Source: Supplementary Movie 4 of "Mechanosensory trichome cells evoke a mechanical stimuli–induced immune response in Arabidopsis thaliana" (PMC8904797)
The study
The authors apply artificial raindrops or gentle brushing to Arabidopsis thaliana leaves and test how the leaf surface senses mechanical force and what this does to calcium, gene expression and resistance to pathogens. They ask in particular about trichomes, the hair-like cells of the leaf epidermis.

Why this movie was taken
It is the wild-type (Col-0) half of a pair; the other movie shows gl1, a mutant lacking trichomes. The plant expresses the cytosolic calcium sensor GCaMP3 from the 35S promoter (green, brighter when calcium rises; the brightest areas appear yellow to white, but no colour scale is given). The upper (adaxial) side of a whole leaf was gently brushed; the methods give 4-week-old plants for this test. Single panel, fluorescence stereomicroscope. The printed clock runs from 0.0 to 268.4 s, roughly 0.8 s per distinct frame. The moment of brushing is not stated. Scale bar 0.5 mm. Genotype comes from the supplementary list; the frames carry no genotype label.

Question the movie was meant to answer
Does cytosolic calcium change in a wild-type leaf after brushing, and if so when, where and in what pattern?

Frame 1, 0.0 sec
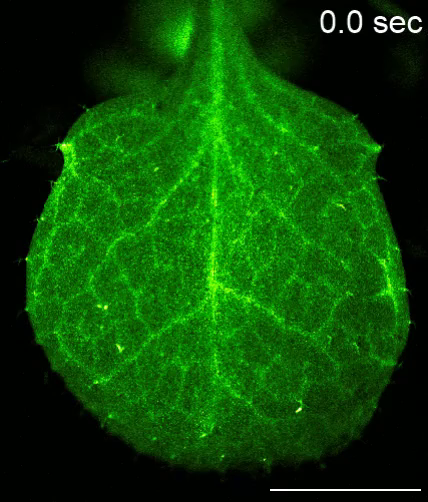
The leaf appears to be at rest, its cells holding cytosolic calcium low: the blade gives a dim, fairly even GCaMP3 signal with no bright patch or advancing front. Plant cells keep cytosolic calcium near 100 nM by pumping it into the vacuole, ER and cell wall, so opening channels in those membranes can raise it within seconds. GCaMP3 brightens when calcium binds its calmodulin domain.

The epidermis facing the brush is a sheet of pavement cells and stomata studded with trichomes, large single cells, often branched, that project from the surface. A few bright, branched specks on the blade and fine spikes along the margin are probably these hairs. A bent trichome could act as a lever, straining its base and the surrounding cells; the movie asks whether and where calcium rises after brushing, and the trichome-less gl1 leaf tests whether hairs are needed.

The midrib, lateral veins and marginal teeth already stand out. With a single-wavelength sensor, this may reflect more reporter or densely packed, cytoplasm-rich cells, rather than higher calcium, so only changes from this pattern will be informative. Since the brushing time is not given, calling this the unstimulated baseline remains an inference.

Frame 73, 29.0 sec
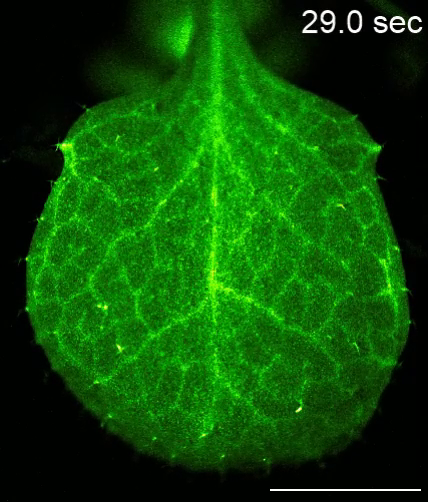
The leaf still holds its cytosolic calcium near the starting level. Over 29 s no patch of blade flares, no front spreads, and no ring of cells lights up around a trichome. The margin and hairs also keep their positions and no brush appears, so contact has probably not happened yet, which strengthens the resting-baseline reading.

The one slow change is a faint, even brightening: veins and the islands of blade between them both gain about 4% in displayed brightness, with no starting point or direction. A calcium signal in the veins should have lifted them above the islands, and it does not. Calcium might be drifting up slightly in all cells, perhaps after handling or the onset of excitation light, but light or sensor behaviour could do the same, so I would not call it a calcium response.

This quiet stretch is useful: touch-evoked calcium rises in other plant tissues typically appear within seconds, so a real response should stand out from this slow drift.

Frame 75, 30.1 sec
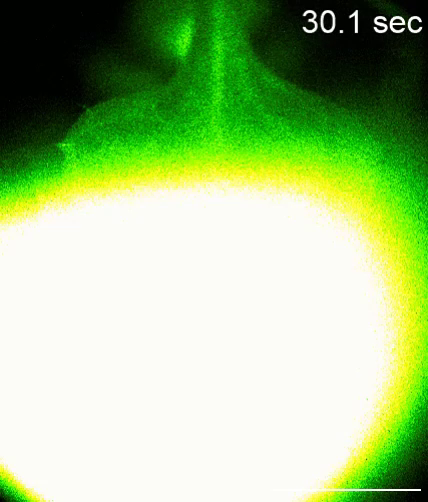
The leaf is probably being brushed now, or is about to be, so its resting phase seems to end between 29.0 and 30.1 s. The glare over most of the blade cannot be read as cytosolic calcium: it spreads well past the leaf margin, where there are no cells to carry GCaMP3, and it ignores veins and leaf outline. An out-of-focus brush, strongly reflective or fluorescent, would explain it.

Beneath it, bristles may be bending trichomes and denting pavement cells, which could open mechanically gated calcium channels, but any response there is hidden. The petiole and its midrib, still in view, stay about as dim as before, so no strong calcium rise has reached them. The tooth near the leaf base holds its position, so that part of the leaf has not been visibly pushed aside.

This gives an approximate time zero; the cells' response can be judged only once the glare clears.

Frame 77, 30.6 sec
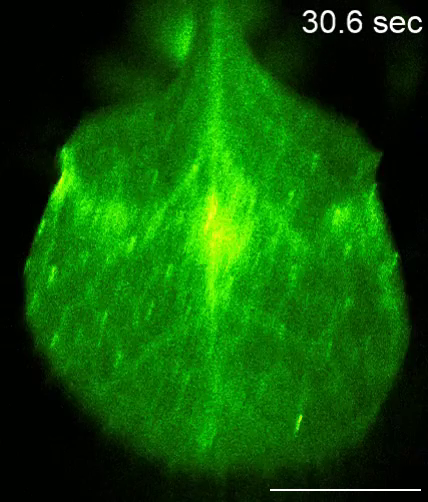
Leaf cells probably have begun to raise cytosolic calcium where the brush pressed: GCaMP3 is now brightest along and beside the midrib in the basal half of the blade, with weaker patches toward both margins and below one marginal tooth. The glare vanished within about 0.5 s, as expected for a brush lifting away, and what remains stays inside the leaf outline and partly follows the midrib, so it fits cells better than leftover glare. So fast a rise would suit mechanically gated channels opening directly, before any signal has had time to travel. The petiole and distal blade remain much dimmer.

The blade is probably still recoiling, because its bright specks, probably trichomes among them, are smeared into parallel streaks. Tilting or bending could also brighten a region without calcium, and the smear hides any ring of cells around a trichome base. Persistence or spread once the leaf settles would support calcium.

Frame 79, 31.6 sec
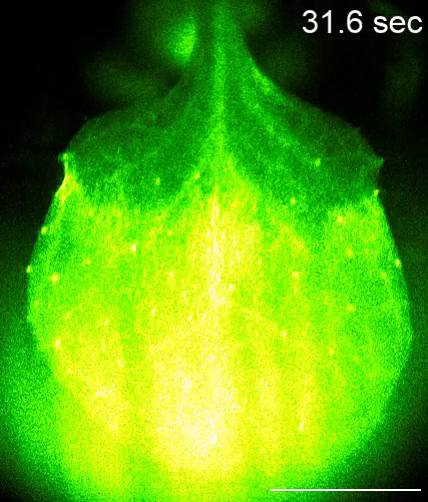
Leaf cells around the midrib and below one tooth probably still hold raised cytosolic calcium, but another stroke of the brush now hides much of the response. GCaMP3 signal fills the area from just below the marginal teeth toward the tip, with the patches seen at 30.6 s still in place. The leaf has settled, its specks sharpened from streaks to points, so recoil no longer explains the midrib brightness. The basal edge of the bright zone stays inside the leaf outline, is fairly abrupt and bulges toward the petiole along the midrib. The base beyond it remains much dimmer, which suggests that mainly contacted cells responded, probably through channels opened by the force, though a very fast spread cannot be excluded.

Toward the tip, glare spills strongly past the margin, and weaker glare lies beside the brushed zone too, so the brush is probably still overhead. Brushing therefore did not end at 30.6 s, and the brightness filling the space between the earlier patches cannot be read as calcium.

The leaf base has also shifted toward the tip by about 3% of the leaf's width, so the force reaches beyond the cells under the bristles and may bend the petiole-blade junction. No rings around trichome bases can be resolved.

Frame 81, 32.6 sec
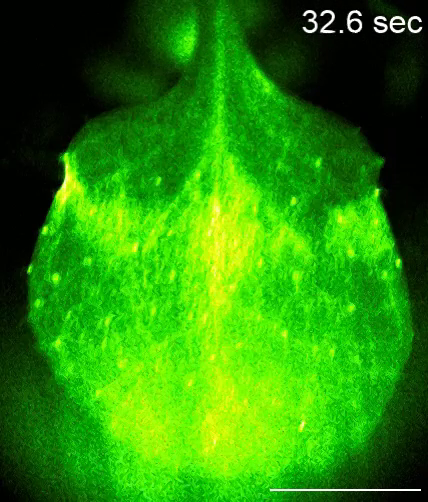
Cells in the basal part of the brushed zone are holding raised cytosolic calcium, and the response now looks patchy. GCaMP3 stays bright along the midrib, below one marginal tooth and near the opposite margin, with weaker signal between these patches. The tooth patch has kept its brightness even as the overlying glare faded, which supports a real calcium rise, probably where bristles strained the tissue most.

Elsewhere the blade dimmed sharply, but so did the area outside the leaf. This is more likely the brush moving off than cells pumping calcium out within a second. Glare still covers the tip, where calcium remains unreadable.

The responding zone's basal edge has barely moved and the petiole stays dim. This fits direct activation at the contact sites, though one second is too short to exclude a slow cell-to-cell wave. Trichome-centred rings are still not resolved.

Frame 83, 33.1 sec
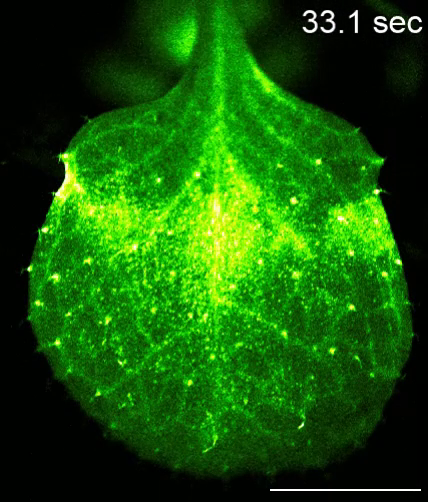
Leaf cells are keeping cytosolic calcium high in a patchy band across the basal half of the blade, and the brush has now cleared enough to read the whole leaf. GCaMP3 remains bright along and beside the midrib, below one tooth and near the opposite margin, while the surroundings have gone dark. Patches that outlast the glare in a sharply focused leaf are strong evidence for calcium, not reflection.

One flank of the petiole-blade junction, outside this band, is also brighter than before contact. The brush has left the leaf base displaced toward the tip, so cells there probably responded to bending or stretching; a changed tilt could add to it.

The tip half is dim between its veins, so most of its earlier brightness was brush glare. The brush passed over it last, so its cells may be lagging by a second or so, or may have been strained less.

Around the midrib the signal is grainy and thins out sideways and tipward, so probably individual cells or small groups respond unequally. Presumed trichomes are bright points, but none has a clear ring of raised calcium. The band's basal edge has barely moved and the petiole is still dim, so no spreading wave is evident yet.

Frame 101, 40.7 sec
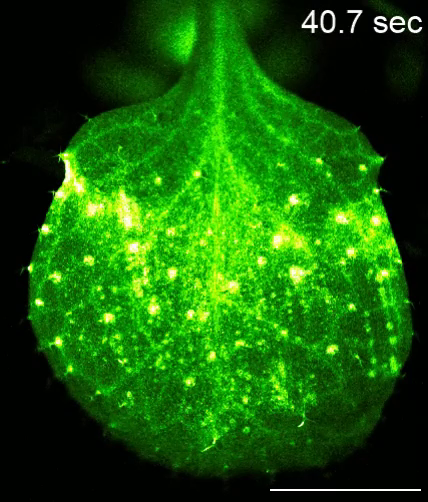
Leaf cells are shifting from a broad calcium response to many local ones. Around the midrib, the diffuse GCaMP3 signal fades steadily over about 7 s, so cells there are probably pumping calcium out as channel opening subsides. Meanwhile, presumed trichome sites across the brushed blade brighten and widen from points into small patches, mostly without moving. This probably means calcium is rising in the trichome base and spreading into neighbouring cells, as expected if bent hairs focus strain there. Separate rings of cells are not resolved, and brightening within the hair base could contribute.

Other spots brighten in rows running base to tip beside one margin and between midrib and the opposite margin. They probably mark bristle tracks, so some cells may respond to direct contact without a hair.

Distal spots also emerge over several seconds, making the earlier guess of a one-second lag too short. The petiole and extreme tip stay dim: there are many local sources, but no leaf-wide wave.

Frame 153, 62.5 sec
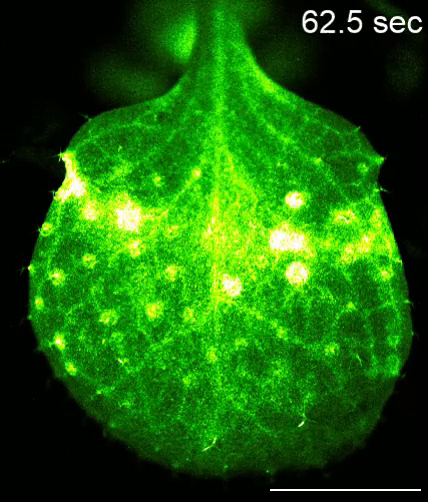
Calcium is now spreading outward from many of the presumed trichome bases. At weaker sites, compact GCaMP3 spots have opened into rings with dimmer centres: the first cells are probably pumping calcium out while their neighbours take up the rise. The strongest sites, beside the midrib and below the tooth, become broad, saturated patches, and neighbouring ones merge. The two clearest strong patches nearly double in radius after 40.7 s, over half of it within 10 s. This slowing fits a messenger thinning as it diffuses from the hair: in other Arabidopsis work, touched trichomes launch radial calcium waves that slow with time, attributed to amino acids diffusing between cells (PMC9586480). A cell-to-cell relay remains possible.

I give no absolute speed. The printed bar makes this leaf only 1.3 mm wide, and its strong patches about 0.06-0.07 mm across, where another brushed leaf in this study shows roughly 0.3-0.45 mm at this delay. The bar is therefore probably several-fold too short.

Meanwhile, the fine grains and bristle-track rows mostly fade, so direct contact without a hair probably gives a briefer response.

The midrib's fade was only a first phase: diffuse signal there rises again from about 50 s. Both flanks of the petiole-blade junction also brighten from about 52-55 s. One had already flared at contact, so local bending, not only transmission from the blade, may have started it.

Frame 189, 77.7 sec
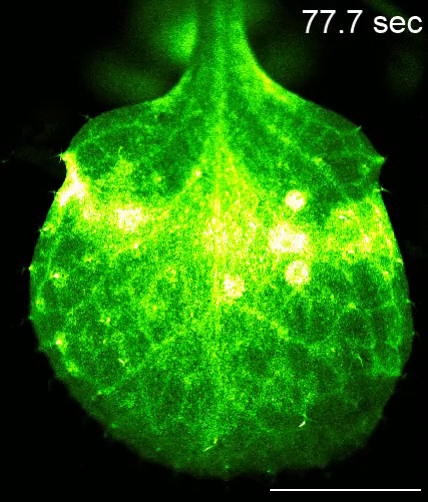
The brushed tissue is entering a second, slower calcium phase while the trichome-centred one winds down. Weaker rings away from the midrib blur and fade, so those cells are probably pumping calcium out. The strongest rings are still widening, by about a tenth in radius since 62.5 s and at half the earlier rate or less, while dim centres open in some. Cells farther out therefore keep joining as the first responders clear, and the slowing without a stop still fits a messenger that thins as it spreads.

GCaMP3 meanwhile climbs around the midrib through the whole interval, somewhat more slowly toward its end. With the tooth side and opposite margin, it forms an uneven band across the blade, roughly where the first response was strongest. The tissue brightens largely in place, while dark gaps remain beside nearby rings, so merging rings alone do not explain it. Delayed calcium release or entry, perhaps in deeper mesophyll, is possible, but this view cannot resolve cell layers.

Both petiole-blade flanks and the basal midrib brighten further. The flank signal is strongest along the blade's outer edge, not on a vein, so it is weak evidence for transmission along veins. The tip stays dim.

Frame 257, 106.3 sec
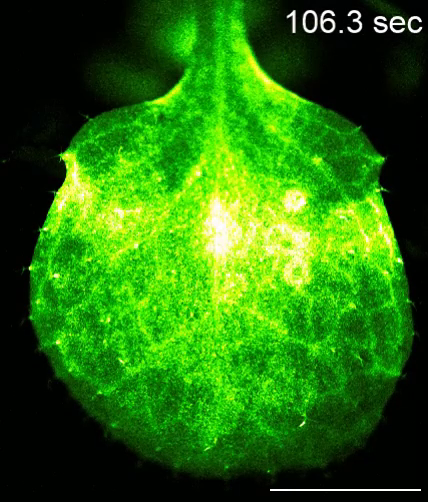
Calcium is shifting from the trichome-centred rings to the midrib and the blade between the veins. GCaMP3 keeps climbing along the basal midrib and saturates in an elongated patch by about 96-106 s. This patch builds in place on the midrib rather than growing out of a nearby ring, so probably vascular or overlying cells have their own delayed calcium entry or release. In other work, touching trichomes beside the main vein raised calcium in that vein for at least two minutes, and a mutant in three glutamate-receptor-like channels responded much less to touch (PMC10511701); nothing here identifies the channel.

Meanwhile, the rings beside the midrib open wider dim centres while their outer edges creep on, about a sixth to a fifth farther out than at 77.7 s, and in one the brightest cells now form an annulus. Calcium is clearing from the inside as outer cells still join, so the spread is slowing rather than stopped. The large spot on the tooth side breaks up.

The islands between veins gradually brighten, including tipward, and blur the vein pattern. This second rise began at the midrib near 50 s but in the distal blade only around 65-70 s, so it may spread outward. With no sharp front, though, it looks like a slow, graded rise rather than one travelling wave. Both petiole-blade flanks are now bright; the extreme tip remains dim.

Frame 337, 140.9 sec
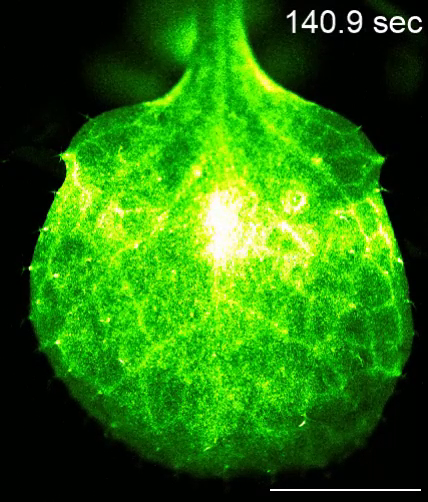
Calcium is concentrating around the midrib while most trichome-centred responses shut down. The saturated GCaMP3 patch widens sideways until about 135 s, then changes little. It now extends beyond the midrib, so flanking cells are probably joining by spread from the midrib or by their own delayed calcium entry. Because the signal is saturated, a rising level could also push its apparent edge outward, so this is not a clean wave speed.

Beside it, the lower ring fades and breaks up, and a smaller one next to the midrib dissolves. The ring nearest the leaf base opens a clear dim centre: its brightest cells now lie well out from the presumed hair and its edge is about a tenth farther out than at 106.3 s. A slow concentric wave is therefore still moving there, with calcium clearing behind it.

A straight streak emerges among the fading rings from about 119-129 s. It follows a lateral vein already visible at rest, so it is a vein-associated response rather than a hair.

The islands in the middle of the blade brighten slightly and then ease by 140.9 s, and the tooth-side glow subsides, leaving veins clearer. The slow rise is probably near its peak in mid-blade. The extreme tip is still the dimmest part, but it is inching upward.

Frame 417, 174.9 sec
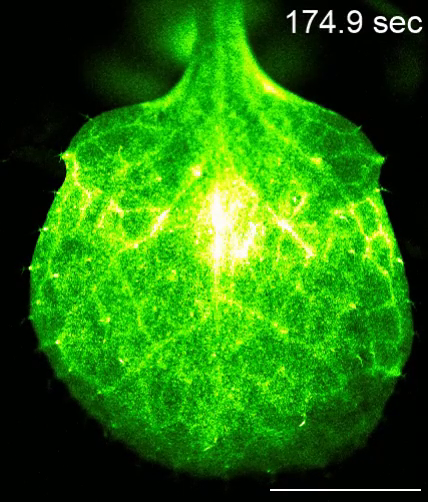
Calcium is retreating from the blade between the veins and persisting or rising along parts of the vein network. GCaMP3 eases in many mid-blade islands and along the outer edge of both petiole-blade flanks, where cells are probably pumping calcium out, supporting a slow rise that has passed its peak there. Toward the margins and tip it still brightens faintly, so the leaf's edge lags behind its middle. The ring nearest the leaf base breaks into a faint remnant.

Beside the midrib, the saturated patch first fills in on one flank and tipward. By about 169-175 s it splits into a narrow midrib strip and a neighbouring patch with dimmer gaps, so recovery has probably begun unevenly there.

The straight streak along the lateral vein stands out more, but chiefly because its surroundings fade while it holds nearly steady. Across the midrib, a near-mirrored segment of lateral vein truly gains signal throughout this interval, against a level background. That suggests delayed calcium entry or release in vascular or overlying cells. The segment brightens in place, so no travelling direction can be read.

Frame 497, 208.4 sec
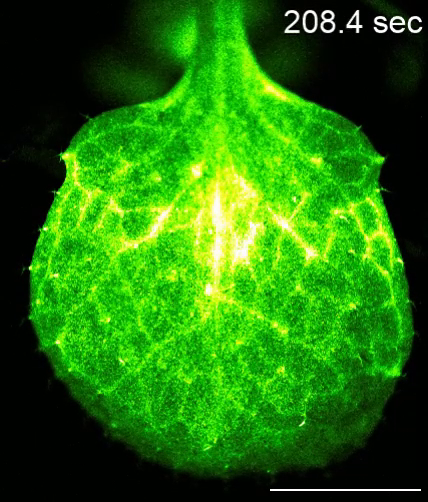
The middle of the leaf is slowly recovering from the brushing response, but isolated cells can still start a calcium rise. Around the midrib, the saturated GCaMP3 area keeps shrinking into a narrow midrib strip and a ragged neighbouring patch, with a widening dimmer gap between them; cells there are probably pumping calcium out at unequal rates. The ring remnant nearest the leaf base is almost gone, and many mid-blade islands ease further, while margins and tip still brighten faintly.

The vein response outlasts that of the blade and is lengthening. The streak fades slightly and its counterpart has reached a plateau, but stretches farther along these lateral veins gain signal, including one toward the margin that rises after the segment beside it. Signal may be passing along the vein, or neighbouring stretches may respond with different delays.

Against this decline, a compact spot flares beside the midrib, near a lateral-vein junction. It is absent at about 193 s, faint by 198-200 s and bright at 208.4 s. The printed bar would make it about 30 µm across, but that bar is probably several-fold too short, so a small group of cells is more likely than one. No presumed trichome lit up here after brushing. Because it starts nearly 170 s after brushing, with no visible front reaching it, delayed local calcium entry or release is more likely than direct mechanical opening. No ring has formed around it yet.

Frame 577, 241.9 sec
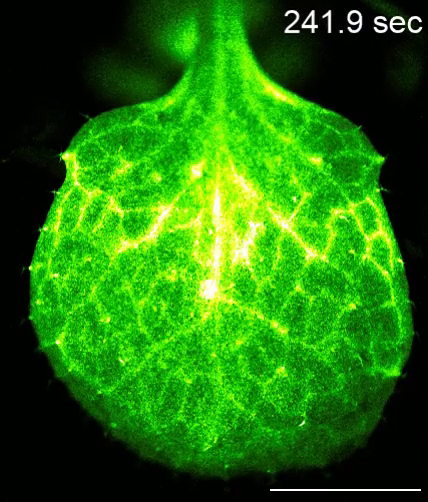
The late spot beside the midrib is recruiting its surroundings while the middle of the leaf keeps recovering. Its GCaMP3 patch roughly doubles in diameter, mainly before about 230 s, then slows. That pace closely matches an earlier strong trichome-centred patch, which also nearly doubled in about 22 s before slowing. The same process, a diffusing messenger or a short relay between cells, probably spreads calcium here too, although no hair is resolved at its centre. The patch is still filled, with no dim centre, so its first cells show no clearing yet, though saturation may hide this and exaggerate the growth. The lateral vein beside it carries no moving front.

Around the midrib, the saturated area narrows further. The first two lateral-vein segments to brighten are slightly dimmer, so they have begun to recover, but stretches farther along the same veins hold or still gain a little. The vein response is therefore passing its peak piece by piece, later than the blade.

Many mid-blade islands also ease, leaving the network sharper. The margins and tip, by contrast, are still inching upward.

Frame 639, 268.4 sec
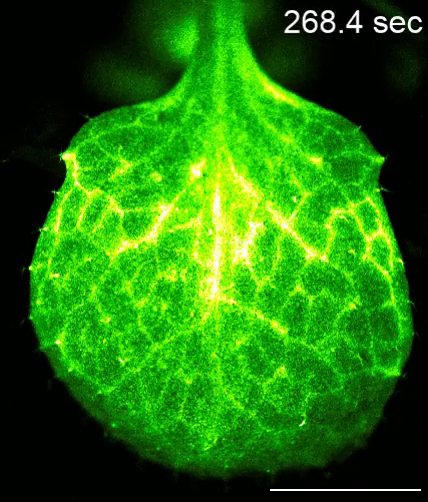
The late spot beside the midrib is now winding down, so its cells are probably pumping calcium back out about a minute after the spot appeared. Its GCaMP3 patch stays solid and widens only slightly until about 255 s. It then loses saturation and turns grainy, with dimmer gaps inside but no clean ring. Rise, short spread, slowing and clearing repeat the course of the trichome-centred patches, so a similar local process probably runs even when it starts long after the brush, although no hair is resolved there.

Elsewhere recovery has nearly stalled. The midrib strip and its ragged neighbour lose a little more signal, but the islands between veins barely change, the lateral veins stay close to their level and the margins and tip still inch upward. Cells may be settling at a raised calcium level, with entry and pumping in balance; slow sensor or light effects could add a little.

The movie ends about 240 s after brushing with GCaMP3 over most of the blade still well above its resting level, most clearly around the midrib and lateral veins. The wild-type leaf thus gave a fast contact response, local rings that spread ever more slowly and a slower midrib, blade and vein phase, but no single leaf-wide wave; only gl1 can test which parts need trichomes.

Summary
Leaf cells normally hold cytosolic calcium low; force can let calcium in, and pumps then remove it. The leaf stayed near baseline until the brush probably arrived at about 30 s. By 33.1 s, once most glare had cleared, cells around the midrib, below one tooth, near the opposite margin and at one flank of the petiole-blade junction held raised calcium, probably a direct response to contact or bending. From about 33 to 50 s this signal faded around the midrib, while calcium rose at scattered presumed trichome bases and spread into rings or patches. Weak rings faded by about 78 s; the strongest kept widening, ever more slowly, to about 140 s as their centres cleared. A slower phase overlapped them: signal at the midrib rose from about 50 s without a pause and saturated by about 96-106 s, and the blade between veins and both petiole-blade flanks also brightened. Mid-blade islands eased after about 130 s, while lateral veins brightened piece by piece and margins and tip crept upward. One new spot flared at about 198 s. By 268.4 s recovery had nearly stalled, well above baseline.

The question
Yes: GCaMP3 reports that cytosolic calcium rises in this leaf after brushing. The movie answers "whether" clearly, since the 0.0 and 29.0 s frames are quiet and the signal at 33.1 s outlasts the glare. It answers "where and in what pattern" well for the visible surface: patchy contact response (33.1 s), local rings (40.7-62.5 s), then midrib, blade and vein signal (106.3-268.4 s), with no single leaf-wide wave; the extreme tip rose least visibly and last. "When" is only partly answered, because brushing time is inferred and glare hides the first second or more, as at 31.6 s. Saturation limits amplitudes. The paired gl1 movie shows brief grains and bristle-track rows and a midrib patch near the tip, but no widening rings and only a slight leaf-wide rise. That fits a need for trichomes, but it is one leaf per genotype and the brushing force is unknown.

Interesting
1. The midrib and lateral veins respond later and longer than the rings, and stretches farther along the veins brighten later still. Veins may carry or store a touch signal. I am confident of the timing, less so of transmission, because no front was seen; the flanks are poor evidence, as one already responded at contact. Elsewhere, touching trichomes near the main vein raised its calcium for at least two minutes (PMC10511701). Test with vein-specific sensors, mutants in glutamate-receptor-like channels, and brushing only the tip half.

2. Rings spread a short way, slow down and often clear from the centre. This suits a messenger that dilutes as it diffuses, as proposed for touch and wound waves, whose wound form persists when plasmodesmata are closed (PMC9586480); a failing relay is the alternative. I am fairly sure of the pattern but not the mechanism. Test by bending one trichome at cellular resolution with extracellular glutamate imaged or calcium entry blocked. Distances need a verified scale bar: ring and leaf sizes suggest that this one is several-fold too short.

3. A spot beside the midrib flares nearly 170 s after brushing, then spreads at the pace of an earlier trichome patch and fades. It could be delayed excitation, or spontaneous activity; a single event cannot decide. Test by counting such spots in brushed and unbrushed leaves.

